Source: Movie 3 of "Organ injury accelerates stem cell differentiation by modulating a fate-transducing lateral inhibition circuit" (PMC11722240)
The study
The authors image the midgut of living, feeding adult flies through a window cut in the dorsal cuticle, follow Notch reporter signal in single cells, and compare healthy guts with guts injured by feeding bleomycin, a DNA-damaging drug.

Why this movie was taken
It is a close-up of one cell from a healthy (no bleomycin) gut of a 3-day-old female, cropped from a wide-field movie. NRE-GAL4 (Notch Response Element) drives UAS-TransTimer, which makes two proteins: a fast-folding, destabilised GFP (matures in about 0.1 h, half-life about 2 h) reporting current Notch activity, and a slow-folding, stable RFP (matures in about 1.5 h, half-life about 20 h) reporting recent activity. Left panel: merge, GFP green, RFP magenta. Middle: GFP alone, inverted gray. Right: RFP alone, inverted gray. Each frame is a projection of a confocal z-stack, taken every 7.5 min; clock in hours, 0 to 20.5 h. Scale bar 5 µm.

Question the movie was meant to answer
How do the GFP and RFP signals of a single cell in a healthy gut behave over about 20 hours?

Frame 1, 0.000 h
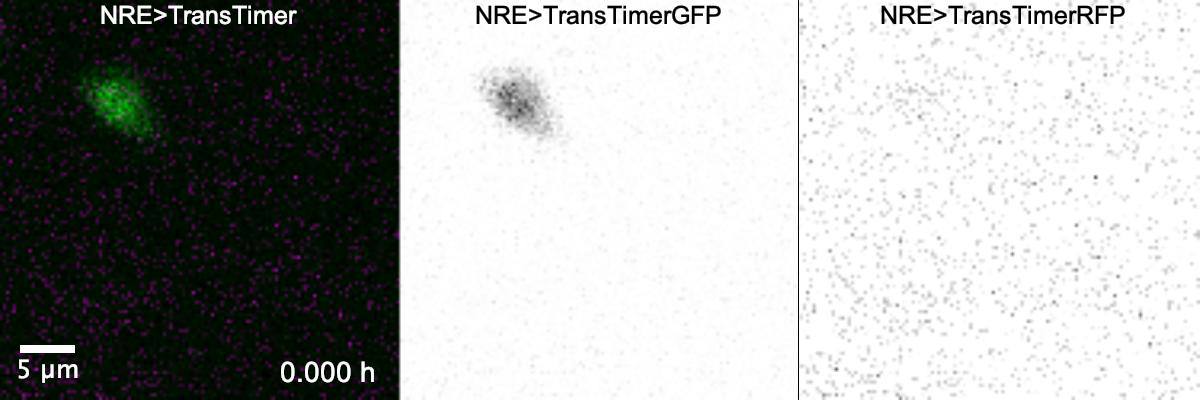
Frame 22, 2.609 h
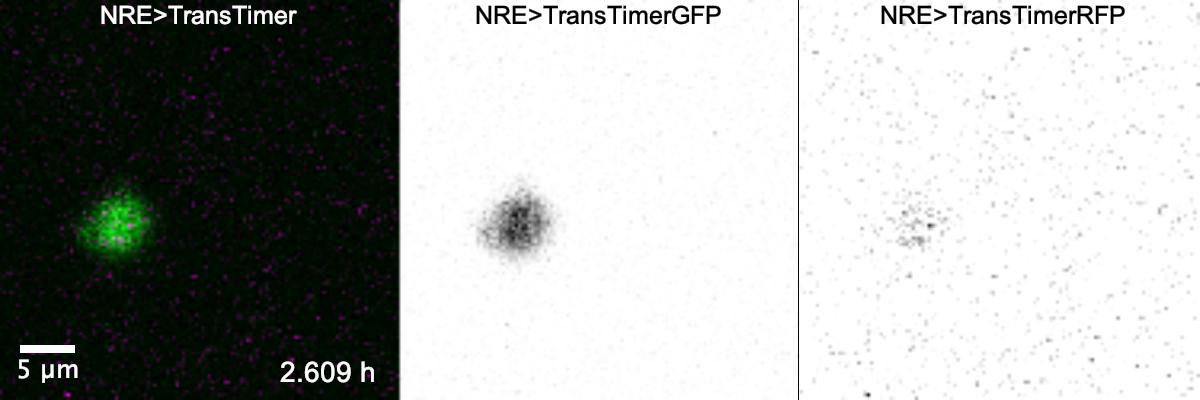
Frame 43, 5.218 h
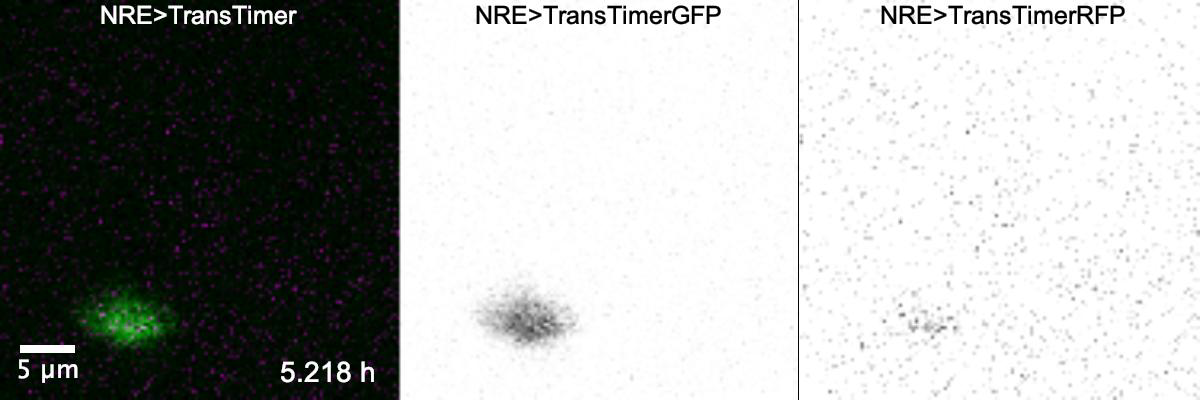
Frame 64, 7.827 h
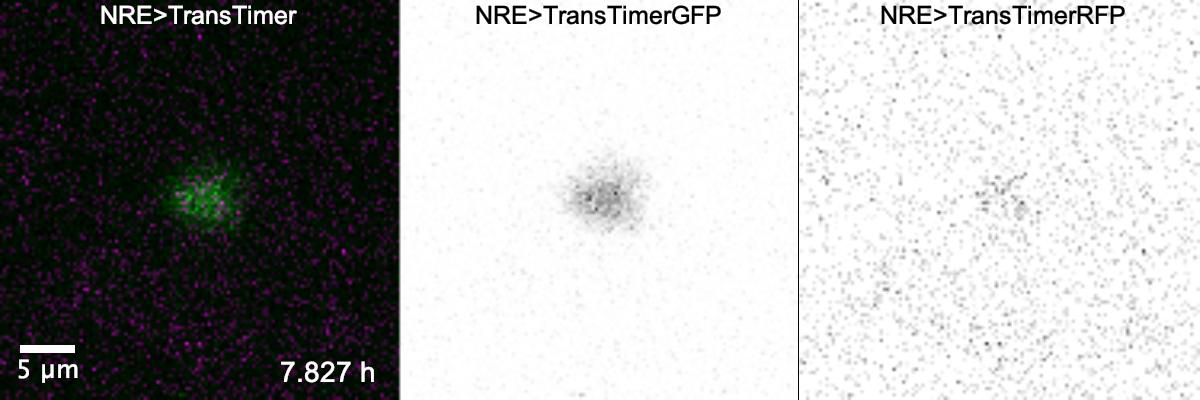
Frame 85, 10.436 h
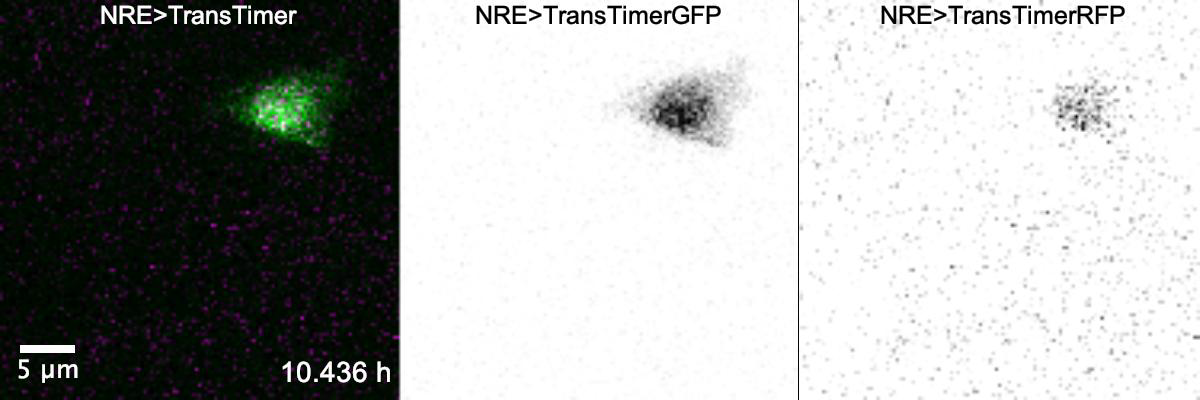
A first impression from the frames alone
Notch reporter output ramps up over about half a day, slower than one switch-on step predicts. Seen: GFP is moderate at 0 h, RFP is at most a trace until about 1.7 h, and GFP then climbs in well-seen frames to a dense plateau at about 11-13 h while RFP rises until about 16-17 h. Known: with a 2 h half-life, GFP should reach about 90% of a new steady level in roughly 6.6 h after a single step in synthesis, and this cell was already making GFP at the start. Inference: Notch input may rise gradually or in stages instead of flipping once, for example as ligand contact grows. Slow GAL4 build-up or a better-placed cell could also stretch the curve. Early rising GFP with little RFP favours recent onset over long-standing signalling.

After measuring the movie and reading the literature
Slow Notch-reporter rise: real, already plotted
One fly gut cell's Notch reporter really does brighten for about half a day, but the paper already plots this rise, and the reporter's built-in GAL4 relay could make a single switch-on look almost equally slow.

What cannot be tested here comes first: GAL4 lifetime in this cell, ligand contact and raw depth. The cause of the slow rise is therefore inferred from fits to 1 cell, with 1 injured-gut cell for comparison.

A stem-cell daughter becomes an enteroblast when Notch signalling rises. The reader saw this cell's reporter climb for half a day, longer than a two-hour GFP should need after one switch, and suggested gradual Notch input.

The climb is seen. GFP rises from about 250 to 777 units by 11-12 h and then stays near 700; RFP rises from 12 to about 340, levelling at 16-17 h. The same cell rises in the separate Movie 4 crop, and the authors' trace in Fig. 4f has the same shape. Against a clean reading, frames dip strongly while the cell moves, the GFP core clips after about 10 h, and the reference neighbour is itself clipped and falls by about a quarter early on. Its opposite trend makes depth an unlikely main cause but does not exclude a contribution.

The reader's arithmetic holds for GFP driven directly by the promoter: a step without lag fits worst in 3 of 3 data sets. Letting GFP live 4 h helps but does not close the gap. Yet this reporter is indirect: NRE makes GAL4, which makes TransTimer. A step with a lag of about 3 h half-life fits 2 of 2 cells reasonably, and a Cell 1-like long ramp fits Cell 4 poorly. For Cell 1 alone, a ramp is slightly better in 2 of 3 data sets, and Cell 4 rises faster from half to 90% of plateau (4.0 against 6.5 h), which leaves room for a slow input. The TransTimer paper modelled the GAL4 delay and calls GAL4's half-life unknown. So 'not a plain step' is supported for this cell; 'gradual Notch' is not shown.

Low early RFP favours recent onset. Lag and ramp fits to the movie put it about 2-7 h before imaging, but a Fig. 4f fit gave about 0 h.

Novelty is small. The paper plots this trace, reports rates for 13 healthy cells and calls up-only dynamics similar to or slower than RFP decay; its model also shows steady reporter accumulation. The nearest earlier paper, PMC6277200, reported multi-hour Notch activation with a direct reporter, unrelated to sibling contact. Only the step, lag and ramp comparison remains, and it is inconclusive. A nascent-transcript or destabilised NRE reporter without GAL4, in several healthy-gut cells, would decide.

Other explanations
(1) Gradual or staged Notch input as a major contributor (may coexist with lag): about 0.3. For: best Cell 1 fit in 2 of 3 data sets; direct NRE-GFP is also slow. Against: not separable from lag with GAL4 half-life unknown; no staging or contact shown.
(2) Single step with dGFP living longer than 2 h: about 0.1. For: a 4 h half-life improves the full-movie step cost from 0.0144 to 0.0100. Against: still worse than lag (0.0082) or ramp (0.0073), and the published half-life is about 2 h.
(3) Single step exactly as stated by the reader, 2 h half-life, no lag: about 0.03. Worst in 3 of 3 data sets.
(4) Depth or placement as the main cause: about 0.05. Against: Cell 2 trend is opposite (but clipped), RFP/GFP changes about ninefold, 3D spot trace agrees. For: large dips and movement before 14 h; the RFP/GFP argument is weaker at the start, where RFP is near noise.
(5) Clipping: distorts the plateau after about 10 h; cannot make the earlier rise.
(6) Growth: segmented area goes from about 2,700 to 3,500 pixels, but that measure also depends on brightness; a small contribution is possible.

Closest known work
PMC6277200 (opened), nearest: same group, live adult midgut, direct GBE-Su(H)-GFP:nls. Same: slow Notch-reporter activation over 2.4-6.9 h in 4 analysed cells, GFP still rising afterwards in the example. Differs: no GAL4 or TransTimer, no input model. It found no correlation with sibling contact, against the simple form of the reader's growing-contact idea.
PMC6660218 (opened): models GAL4 delay and compares Su(H)Gbe direct with Su(H)Gbe-GAL4 in larval tissue; models off and 1 h pulse cases with GAL4, not a live gut trace.
PMC8546075 (abstract only) and PMC6706658 (abstract only): related Notch imaging, not tests of this point.
Left as new: only the step, lag and ramp comparison on this one cell, which is inconclusive.

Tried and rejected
Frame-by-frame correction by Cell 2: fluctuations uncorrelated (r -0.12 at lag 0), which neither removes scatter nor proves depth is stable, because Cell 2 is clipped. Free RFP half-life: 3 to 200 h, uninformative; in Fig. 4f it also moved the lag onset to -0.2 h, so the onset time is model dependent. Longer dGFP half-life: helps the step but does not match lag or ramp on the full movie. Time from half to 90% of plateau: 6.5 h for Cell 1, 4.0 h for Cell 4, which goes against one reporter lag explaining everything; but Cell 4 is fully clipped at its peak and then switches off, so this is not decisive. Checks returned no data and were rerun.

